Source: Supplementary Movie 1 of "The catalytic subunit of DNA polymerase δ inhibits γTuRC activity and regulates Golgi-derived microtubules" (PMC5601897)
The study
The authors study PolD1, the catalytic subunit of DNA polymerase δ, in cultured human cells. They change its level and examine microtubules, the Golgi complex and cell migration.

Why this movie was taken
It is the control recording for a wound-healing assay; a companion movie shows PolD1-depleted cells. A confluent layer of human RPE1 cells, transfected with a control siRNA, was starved for 24 h, scratched with a pipette tip, then given medium with serum to induce migration. The cell was chosen from the first row facing the wound edge. Green is Venus-β-1,4-galactosyltransferase, a transiently expressed Golgi marker; only cells expressing it are visible. There is a single wide-field fluorescence panel. The nucleus and cell outline have no marker of their own, and the wound edge is not marked in the frames seen. Images are 5 min apart; the printed clock (h:min) runs from 00:00 to 04:55. Scale bar 10 µm.

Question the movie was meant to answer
In a control cell at a wound edge, do the shape and position of the Golgi change over time, and if so, how?

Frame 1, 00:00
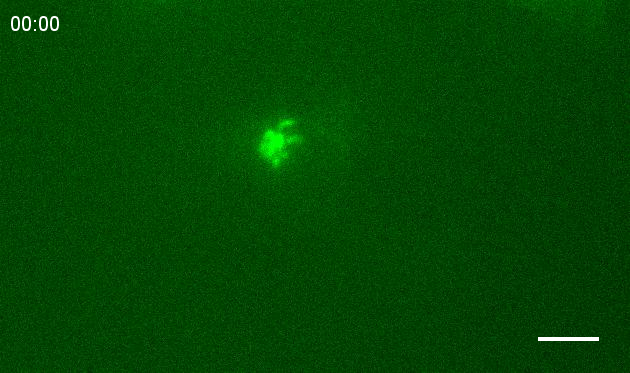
The Golgi of this RPE1 cell begins the recording as one compact, connected body, the form expected when microtubules hold it together beside the centrosome. Venus-β-1,4-galactosyltransferase, an enzyme that resides in trans-Golgi cisternae, is concentrated in a dense mass only 6 to 8 µm across, with a few short arms extending from one side, probably ribbon segments seen edge-on or stacks not fully drawn in.

In other mammalian cells, dynein carries Golgi membranes toward microtubule minus ends while Golgi-nucleated microtubules help link stacks into a ribbon. At a wound edge, Cdc42 and dynein signalling commonly turns the centrosome and Golgi to the front of the nucleus, so that secretion can be directed toward the leading edge. The ribbon must loosen and remodel to make that move.

This control cell was starved and has just been given a wound and serum, so the movie asks whether its Golgi reshapes and relocates when PolD1 is present. Whether the Golgi already faces the wound cannot be judged, because the nucleus, cell outline and wound edge are unmarked. The neighbours are presumably there but express little or no marker. One frame gives only the starting state: compact, with slight extensions.

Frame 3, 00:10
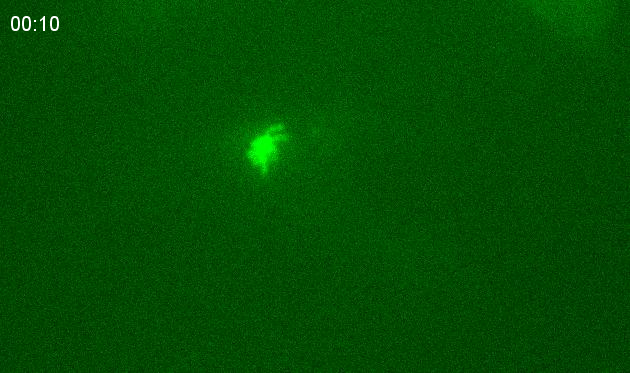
The Golgi stays a single connected body while it shifts about 2 µm and starts to remodel its edges. The shift is steady, about 0.2 µm per minute, and heads away from the side that carries the two longest arms, so these trail behind. Dynein moves single carriers at around a micrometre per second in other cells, so this slow drift of the whole mass more likely reflects the Golgi moving with its centrosome, or the cell beginning to crawl. With no nucleus or fixed landmark, these cannot be separated, and stage drift could contribute.

The trailing arms shorten slightly and lie closer together, and the opposite end narrows into one short tail. The labelled ribbon segments are probably being pulled in and rearranged along microtubules, although tilt or focus could alter their apparent length. No lasting fragment separates, so the ribbon appears to bend without breaking. Whether this motion is toward the wound remains unknown.

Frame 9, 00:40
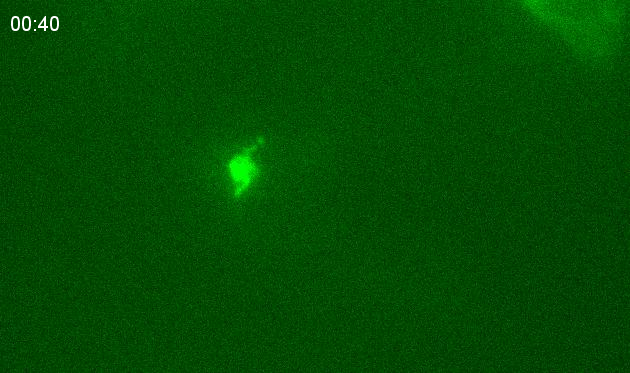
The Golgi keeps travelling as one compact unit while the ribbon at its rear thins and rejoins. The main mass advances roughly 6 µm in 30 min, still about 0.2 µm per minute and in the same direction. The neighbouring labelled cell does not share the sideways part of this motion, so stage drift alone cannot explain it; crawling or centrosome repositioning remains possible.

The two trailing arms thin between 00:10 and 00:20. One becomes an apparently separate spot by 00:20–00:25, is continuous with the mass at 00:30, then stretches into a beaded strand by 00:40. This amends the earlier "without breaking": links may briefly open, or merely become too thin to detect. The other arm dwindles to faint puncta, perhaps small carriers or lagging stacks. At the opposite end, a small bud merges into a longer, tapered tail.

Microtubule-based pulling probably gathers the stragglers, but microtubules are unlabelled here, and the wound's direction remains unknown.

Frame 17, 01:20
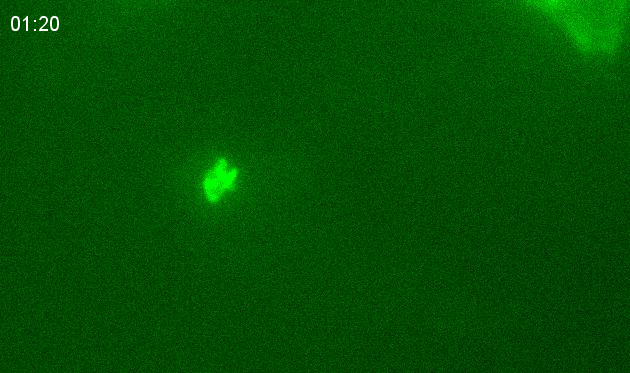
The Golgi gathers in its trailing strand and becomes a rounder, lobed body, while its travel slows. The beaded strand shortens from 00:40 until only a faint nub remains at 01:05, and by 01:15 it is no longer distinct. Until 01:05 its tip moves in the same direction as the main mass but a little over one and a half times as far, so the strand is catching up rather than simply being towed. Dynein pulling along microtubules, or tension in the ribbon, could do this, although fading into poor focus could contribute. The opposite tail is drawn in too.

From 00:55 dimmer gaps open inside the mass, so the ribbon segments probably form loops with unlabelled cytoplasm between them, perhaps around the centrosome. The body advances roughly 4 µm in the same direction, about 3 µm of it before 01:05 at 0.13 µm per minute, then slows to about half that pace. The neighbour's labelled edge moves differently, which again argues against stage drift. Slower travel might mean the Golgi is settling, or the cell is crawling less.

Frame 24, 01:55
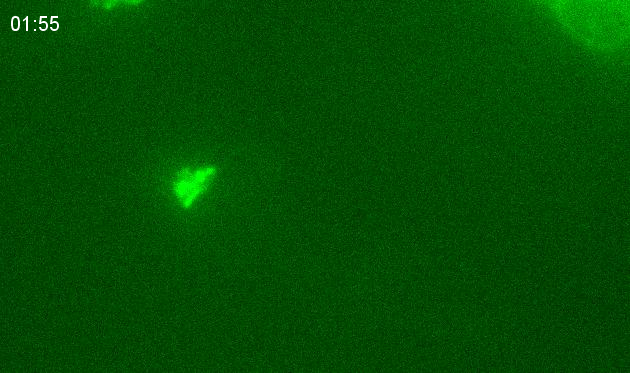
The Golgi keeps remodelling as a connected ribbon and ends as a compact triangle, still travelling the same general way. It opens first: by 01:30 a short knob stands out on a thin neck, and dimmer gaps divide the body into blunt arms. The knob then shrinks to a faint nub by 01:40–01:45, while the arm toward the trailing side and the opposite tip line up into one straight band. Motors and linking proteins are probably sliding and rejoining ribbon segments along microtubules, although a rotating or tilting ribbon could look similar. The straight trailing border might be where the ribbon lies against the nucleus, but that is a guess.

The body advances about 4–5 µm in 35 min without a clear pause, which weakens the earlier idea that it was settling. A second labelled structure, probably another cell's Golgi, enters at the field's edge, so neighbours may be moving too. Whether this Golgi is reorienting inside its cell or being carried by crawling remains unresolved.

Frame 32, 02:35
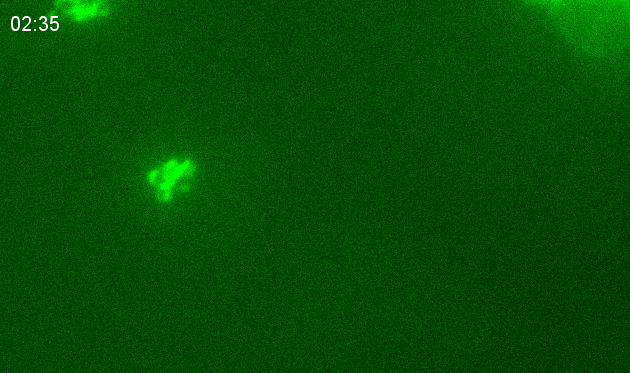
The Golgi first stretches while nearly staying in place, then loosens into lobes and moves on. Until about 02:15 its leading edge creeps forward while the far tip holds its place or lags, so the triangle lengthens into a wedge with a thin point by 02:10. From 02:20 the tip blunts into a knob and the whole body advances at nearly 0.2 µm per minute, making about 3–4 µm over the interval. Stop-and-go travel fits bursts of crawling or intermittent pulling on the centrosome.

By 02:35 a central band carries blunt side lobes separated by dim gaps, so ribbon segments have probably spread apart while staying linked. A faint spot on the trailing side may be a small fragment or a thinly connected stack; it weakens the guess that a straight border marked the nucleus.

The neighbouring Golgi moves the same general way, even while this one stalls. That argues against stage drift and hints that the cells may be migrating together, perhaps toward the wound.

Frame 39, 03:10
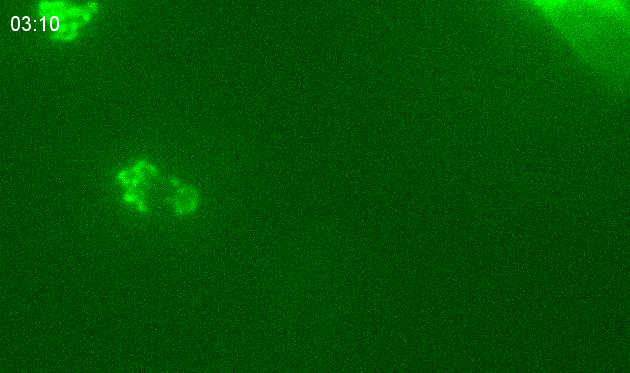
The Golgi now loosens its ribbon and stretches along its direction of travel, from about 9 to 14 µm end to end. At 02:40 it is still compact. From 02:45 a dimmer loop emerges on the trailing side, where the faint spot lay, so that spot was probably part of a thinly connected stack. By 03:00 the leading part is an open crescent, and by 03:10 a gap, with a small spot beside it, separates it from a ring-like rear portion. Fine, undetected bridges may remain, so this is not proof that the ribbon has been cut.

The crescent's leading edge advances about 5 µm while the rear end hardly moves. Pulling on the front, perhaps through the centrosome, may be outpacing membrane that is held or slow to follow. Total Venus-galactosyltransferase signal stays nearly constant while the labelled area grows by about a third, so the dimming mostly reflects the same membrane spreading out. In migrating HT1080 cells, live imaging shows the Golgi passing through a dispersed intermediate before it reforms (PMC12058119). This opening could be a mild version of that remodelling, and it shows that a control Golgi does not stay compact throughout.

The neighbouring Golgi advances in the same general direction and is also lobed, consistent with shared migration.

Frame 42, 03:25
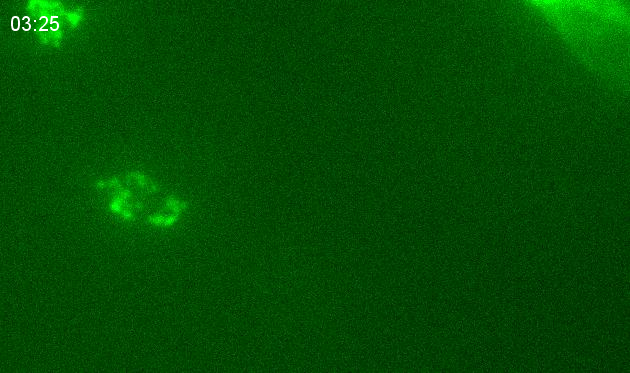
The Golgi's front and rear portions now travel together, so the rear no longer lags but has not yet regained lost ground. Both lobes advance roughly 3.5 µm, and their centres stay about 8 µm apart. The gap first widens slightly at 03:15, when the small spot is no longer distinct from the rear. The rear ring then reshapes into a hook whose lower end swings toward the front, narrowing the gap again to about its 03:10 width or a little less. End to end, the Golgi remains fully stretched at about 15 µm.

By 03:25 the lobes surround a dim centre holding faint puncta, like an open ribbon loop, perhaps around the centrosome, and a beaded arm reaches out ahead in the direction of travel. That the two lobes keep pace suggests they are still coupled, by undetected bridges or by the same microtubule array. Dynein could be reshaping the rear, while other motors or growing microtubules might draw out the arm; ribbon rotation or a focus change could contribute.

The neighbouring Golgi again moves the same way. The other labelled cell's edge also shifts slightly, so some drift is possible, but drift cannot explain the changing gap.

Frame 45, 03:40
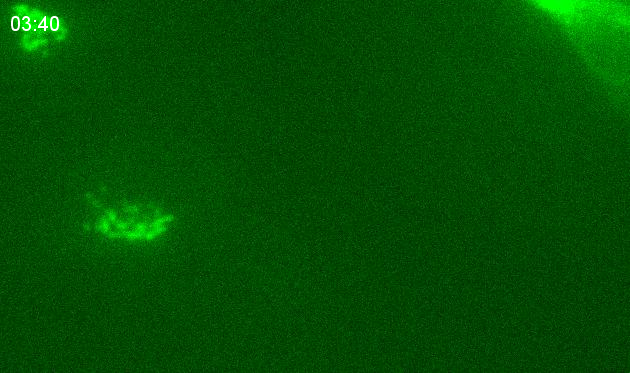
The Golgi now closes its open ribbon, supporting the view that the earlier stretch was a temporary opening. The rear hook straightens into a band and draws alongside the front lobe by 03:35, and by 03:40 the two form one continuous border. The opposite, dimmer arc moves toward this border about twice as far as the border itself advances, so the loop flattens into a shallow, beaded crescent. Dynein-driven gathering and stack-to-stack relinking are probable, although a loop tilting out of the focal plane could also look flatter.

The beaded arm seen at 03:25 dims into faint puncta beside the main body, so it did not become a new front. They may be thinly linked stacks, carriers or membrane out of focus.

The whole body keeps moving, but its path bends toward the newly closed border, while the neighbouring Golgi mostly holds the former heading. The two cells' movements are therefore only loosely coupled, or this Golgi is also repositioning inside its cell.

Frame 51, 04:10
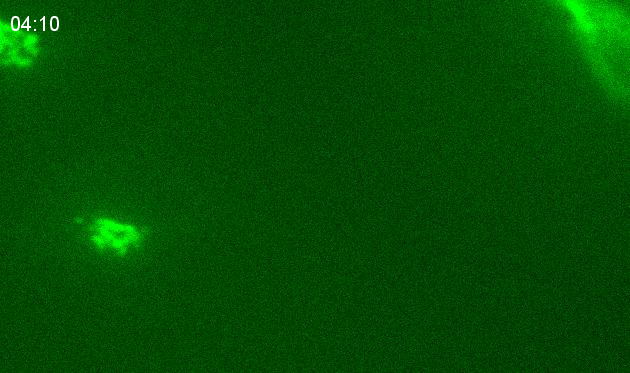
The Golgi finishes recovering from its stretch, gathering its crescent from about 13 µm into a compact body about 10 µm long. The puncta ahead of it come close to the main mass by 03:45-03:50, a few remain in front until 04:00, and most are no longer distinct by 04:05, so they were probably thinly linked stacks being taken back in; one faint spot stays apart. The rear tip draws in by about 4 µm while the opposite end of the body hardly advances, so shortening comes mostly from the rear. By 04:10 dense lobes surround a small dim opening, like a tightened ribbon loop. The body looks brighter, yet its total Venus-galactosyltransferase signal is almost unchanged, so the brightening mostly reports membrane packed more densely. Dynein-driven gathering and relinking of stacks could explain this, although refocusing or tilt may contribute.

The body shifts only about 3.5 µm in 30 min, slower than before. The neighbouring Golgi moves farther on a similar heading while the other labelled cell's edge recedes the opposite way, so drift is not the cause. The similar headings weaken the last note's idea of loose coupling, but crawling and repositioning within the cell remain inseparable.

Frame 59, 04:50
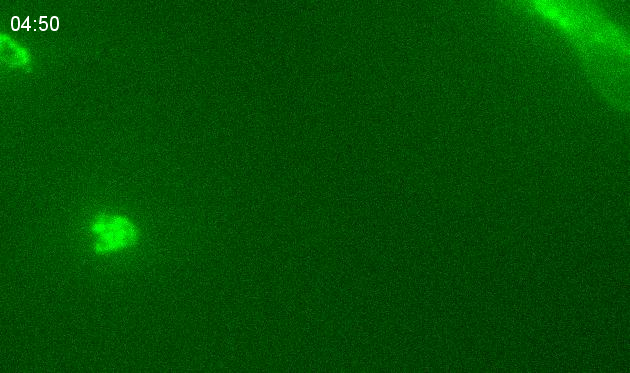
The Golgi now tightens into a compact, rounded mass, and for the first time its sustained travel gives way to a reversal. It shifts ahead by about 2.5 µm, a quarter of its length, by 04:20, then drifts back from 04:25-04:30, ending almost where it stood at 04:10. The neighbouring Golgi does not share this return, so stage drift is unlikely, but its own advance largely stalls from 04:20, though the field's edge now cuts it off. Both cells may therefore be pausing, with this one pulling back slightly, or its centrosome may be rocking between opposing microtubule pulls.

The faint outlying spot moves with the main mass at 04:15 and is gone by 04:25, consistent with a stack being taken back in, although fading could look similar. The ribbon loop, with its central opening, becomes triangular by 04:30, when a lobe on one flank briefly stands almost apart before it is drawn in again. By 04:50 the opening is no longer distinct and blunt lobes meet around a notch on the leading side. Ribbon segments probably pack closer together, but tilt or defocus could also hide the gap.

This control Golgi therefore returns to compactness after repeated loosening and displacement, though its orientation to the wound remains unknown.

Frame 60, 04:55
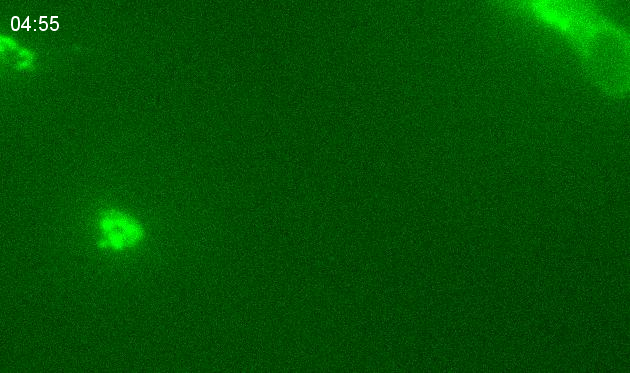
The Golgi ends the recording as a compact ribbon loop that is still slipping back, so the reversal has not ended. In this last 5 min the body retreats by about 1 µm, a ninth to an eighth of its own width, bringing the total retreat since 04:25 to roughly 3 µm. The small central opening reappears, ringed by dense lobes, while the notch on the leading side narrows beside a small knob. This quick return weakens the last note's idea that the ribbon had packed closed: the opening was probably hidden by tilt or focus, or briefly covered by a shifting lobe. The centrosome might lie in the gap, but it is unlabelled. The visible part of the neighbouring Golgi shifts back by a little less, so a small drift could contribute to this last step, although the other labelled cell's edge moves the opposite way.

Over nearly five hours, this control Golgi reaches about 33 µm from its start and ends about 30 µm from it, while it stretches, opens and gathers again without lasting dispersal. That fits a ribbon plastic enough to remodel yet still held together, probably by microtubules and dynein. Whether it turned toward the wound, or was carried by crawling, this movie cannot show.

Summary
In mammalian cells, dynein and microtubules normally hold Golgi stacks near the centrosome, while linkers join them into a ribbon that must loosen when a cell repolarises (PMC8834581). This control RPE1 cell's Golgi, marked by Venus-galactosyltransferase, starts as a dense mass about 7 µm across with short arms (00:00). It moves at roughly 0.2 µm per minute, its trailing arms thinning and one rejoining by 00:40, and becomes compact and lobed by 01:20. Its pace then varies. From 02:45 it opens and stretches, reaching about 14 µm with a visible gap at 03:10. Front and rear then travel at equal pace, still stretched at 03:25; the gap closes by 03:40 as the loop flattens into a beaded crescent, and the membranes gather by 04:10. From about 04:25 the Golgi slips back by roughly 3 µm, and it is still retreating when the recording ends with it compact around a small opening (04:55), about 30 µm in a straight line from its start. Microtubule-based pulling and stack relinking probably drive the remodelling, and crawling probably contributes to the travel.

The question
The movie answers this partly. It shows clearly that Golgi shape changes: the ribbon is compact at 00:00 and 01:20, open and elongated at 03:10, crescent-shaped at 03:40, and compact again at 04:55. Total marker signal stays nearly constant through the stretch and recovery, so the same membrane spreads and regathers; loosening is reversible, with no lasting dispersal. Its position in the field also changes clearly, by about 30 µm, mostly along one heading. Stage drift does not explain this, because the other labelled cells move differently. Position relative to the nucleus or wound is not shown. During about the first 80 min a faint haze, possibly marker in the endoplasmic reticulum, reaches farther on the trailing side, a weak hint that much of the cell lay behind the Golgi; it does not show where the nucleus was. The movie therefore cannot say whether the Golgi reoriented or was carried by a crawling cell. One fully followed Golgi also cannot establish what is typical of control cells.

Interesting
First, the Golgi's front advances while its rear lags (02:45–03:10), then both keep the same pace until the gap closes (03:30–03:40). The ribbon may act as an elastic or intermittently tethered chain. I am confident of the stretch, less so of continuity across the gap. Photobleaching one lobe at 03:10-like moments, with z-stacks, would test whether enzyme still flows across.

Second, the ribbon repeatedly surrounds a dim centre (03:25, 04:10, 04:55), and the neighbour's Golgi also looks open, most clearly from 03:45 on. The centrosome might sit there; confidence is low, since tilt could create or hide gaps. Co-imaging a centrosome marker in three dimensions would test it.

Third, this Golgi and its neighbour mostly share a heading, and from about 04:20 the neighbour largely stalls while this one retreats until the end. Collective migration with a shared pause, plus local pulling back or centrosome rocking, is possible; confidence is moderate for the motion, low for the cause, because the neighbour is partly out of the field. Labelling nuclei, membranes and the wound edge would separate crawling from repositioning.

